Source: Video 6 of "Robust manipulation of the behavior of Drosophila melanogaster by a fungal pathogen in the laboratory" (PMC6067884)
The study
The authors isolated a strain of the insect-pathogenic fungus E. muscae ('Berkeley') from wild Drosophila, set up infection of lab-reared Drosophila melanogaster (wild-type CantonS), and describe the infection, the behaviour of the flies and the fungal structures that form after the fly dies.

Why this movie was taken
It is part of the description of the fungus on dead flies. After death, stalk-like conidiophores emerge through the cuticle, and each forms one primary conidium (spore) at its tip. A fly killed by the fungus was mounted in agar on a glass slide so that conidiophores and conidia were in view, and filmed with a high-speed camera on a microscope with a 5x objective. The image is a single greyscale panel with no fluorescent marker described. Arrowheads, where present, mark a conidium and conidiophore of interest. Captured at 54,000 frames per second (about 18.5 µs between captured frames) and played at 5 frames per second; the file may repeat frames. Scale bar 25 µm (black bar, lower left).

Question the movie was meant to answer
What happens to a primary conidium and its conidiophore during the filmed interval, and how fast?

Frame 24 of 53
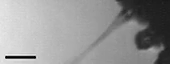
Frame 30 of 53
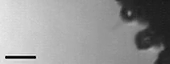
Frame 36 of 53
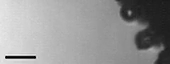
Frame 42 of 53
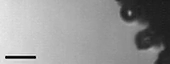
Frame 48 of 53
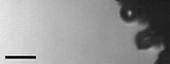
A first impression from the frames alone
A smooth spherical body appears on the fired tip within one or two captures of the jet ending. The frames show a ragged structure with a pale centre at the strand base (frame 24). It becomes a round body about 14 µm across with a bright lens-like spot (frame 30), then a smooth one about 16 µm across (frame 36 on). It sits about 10 µm nearer the fly than the launched spore. Its spot is sharper and brighter than the spore's, which suggests a smoother or more uniform interior. The background says a stalk makes one conidium and does not mention a spore-sized sphere left behind. Inference: it could be retained cytoplasm rounding by surface tension, an elastic wall or septum bulging at the tip as in papilla-everting relatives, or a hidden neighbouring conidium springing into view after recoil. The choice matters because a bulging septum or wall would be a different discharge element from a simple pressurised tube that bursts.

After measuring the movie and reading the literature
Round bead left where a fungus fires
In the one launch filmed, a smooth round body nearly as wide as the spore is seen on the line of the fluid jet about 20 microseconds after the jet's funnel stage; it is most likely leftover fluid, though untested, and the paper's own figure already shows it under the label 'vacant conidiophore'.

What cannot be tested comes first. There is one launch, one angle, no stain and about 75 µs of follow-up, so the composition of the body below is inference.

E. muscae fires each primary conidium from a stalk with a burst of fluid. The first reader noticed a smooth round body where the stalk had just opened. It is real: it is present in 4 of 4 captures after the funnel stage of the one filmed launch. The movie holds nine captures, each repeated. In the main jet capture a dark strand about 9 µm wide leaves the mass. Next the base is ragged, with a translucent funnel thinning to a filament. One capture later, 18.5 µs, the round body with a bright spot is there. Its fitted diameter is 14.7, 16.6, 15.5 and 15.0 µm, with no steady growth, against 16.5 µm for the spore; its outline grows more circular and its spot brighter.

Was it a neighbour hidden behind the spore? During the jet, 14 of 119 pixels of its later outline were open background. Changing thresholds gives 1 to 18 of 95-119, never zero, while controls behave as they should. The conflict is small and at the edge, so I call a static neighbour unlikely, not excluded. To be fully hidden then, it would have had to lie about 4.4 µm away. The last wisp of jet points to the body's centre within half a pixel, which ties it to the muzzle.

Jet, funnel, bead with wisp, then smooth bead is what a weakening fluid jet leaves on a nozzle. I put residual fluid at about 60%. A displaced neighbour is 17%, a bulging wall or torn septum 13%, and the vacant stalk seen end-on 10%. Against a simple answer, the bright spot is not specific: conidia and young tips in Video 4 also have one.

Other movies cannot repeat the event: 0 of 3. In Video 4, at one image a minute, 2 of 2 inspected disappearances leave no lasting sphere; one leaves a low dark cap for one image. Videos 7 and 8 show no muzzle.

Fig. 3C shows the same body, and its legend names the 'vacant conidiophore'. Fig. 3-figure supplement 1 and the reporting form add nothing. The water cannon is established for primary conidia, and a retained bead is an ordinary consequence. De Ruiter et al. 2019, unread, may show it already. What is left as new is a measured sequence from one event; it does not call for a new discharge element.

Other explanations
1. Bulging wall, membrane or torn septum at the tip (about 13%). For: smooth and steady by captures 8-9; a closed septum precedes firing, and papillar eversion fires secondary conidia. Against: ragged, funnel-drawing intermediate; fluid passes the site first; 2 of 2 disappearances in Video 4 leave no lasting sphere, though one leaves a low cap for one image.
2. Neighbouring conidium or tip uncovered or sprung out by recoil (about 17%). For: the site was largely hidden before launch, and the outline conflict with the jet capture is a few edge pixels. Against: to be hidden completely in the jet capture the body would have had to sit at least 5.4 px (about 4.4 µm) away (at threshold 100, less if some conflict is allowed); this corrects my earlier 2-3 µm. The wisp points to its centre, and the rest of the mass is still.
3. The vacant conidiophore itself seen near end-on, the paper's label (about 10% as the whole account; a bead would sit on it).
4. Artefact: rejected; static parts are steady and published Fig. 3C shows the same body.

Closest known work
Nearest opened: PMC6067884 (the source): same single event, body shown and named vacant conidiophore. Left as new: only the measured sequence ragged base, funnel, round body on the jet line, and a fluid reading of it, from 1 event.
PMC8588673 (opened): water cannon with co-ejected cytoplasm for primary conidia, papillar eversion for secondary ones; residue on the stalk not described in passages read.
PMC2528943 (opened): high-speed video of Pilobolus sap jets and of Basidiobolus tip rupture; other fungi, no post-shot bead in passages read.
PMC4959704 (opened): review; Pilobolus stalk collapses after discharge; no bead in passages read.
PMC5417710 (opened): general review; nothing on the fired tip in passages read.
de Ruiter et al. 2019, J R Soc Interface: known only through PMC8588673; not found by search and not read. It may show the same residue. A search on Pilobolus residual drops found nothing relevant.

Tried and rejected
Repeated-frame, drift, exposure and compression artefacts: rejected. Static hidden neighbour of final size and place: disfavoured at all 12 threshold pairs, but by few edge pixels. Steady growth of the body (reader's 14 then 16 µm): not supported; fits run 14.7, 16.6, 15.5, 15.0 µm. Spore-versus-body spot contrast: not used, because focus and angle set it. Video 4: I earlier wrote that its view shifts at 395-397; registration gives 0 globally and 0.5 px locally, although static text may hold the global value at 0, so I withdraw 'shift' and say only that the view looks different there. Videos 7 and 8: no muzzle.

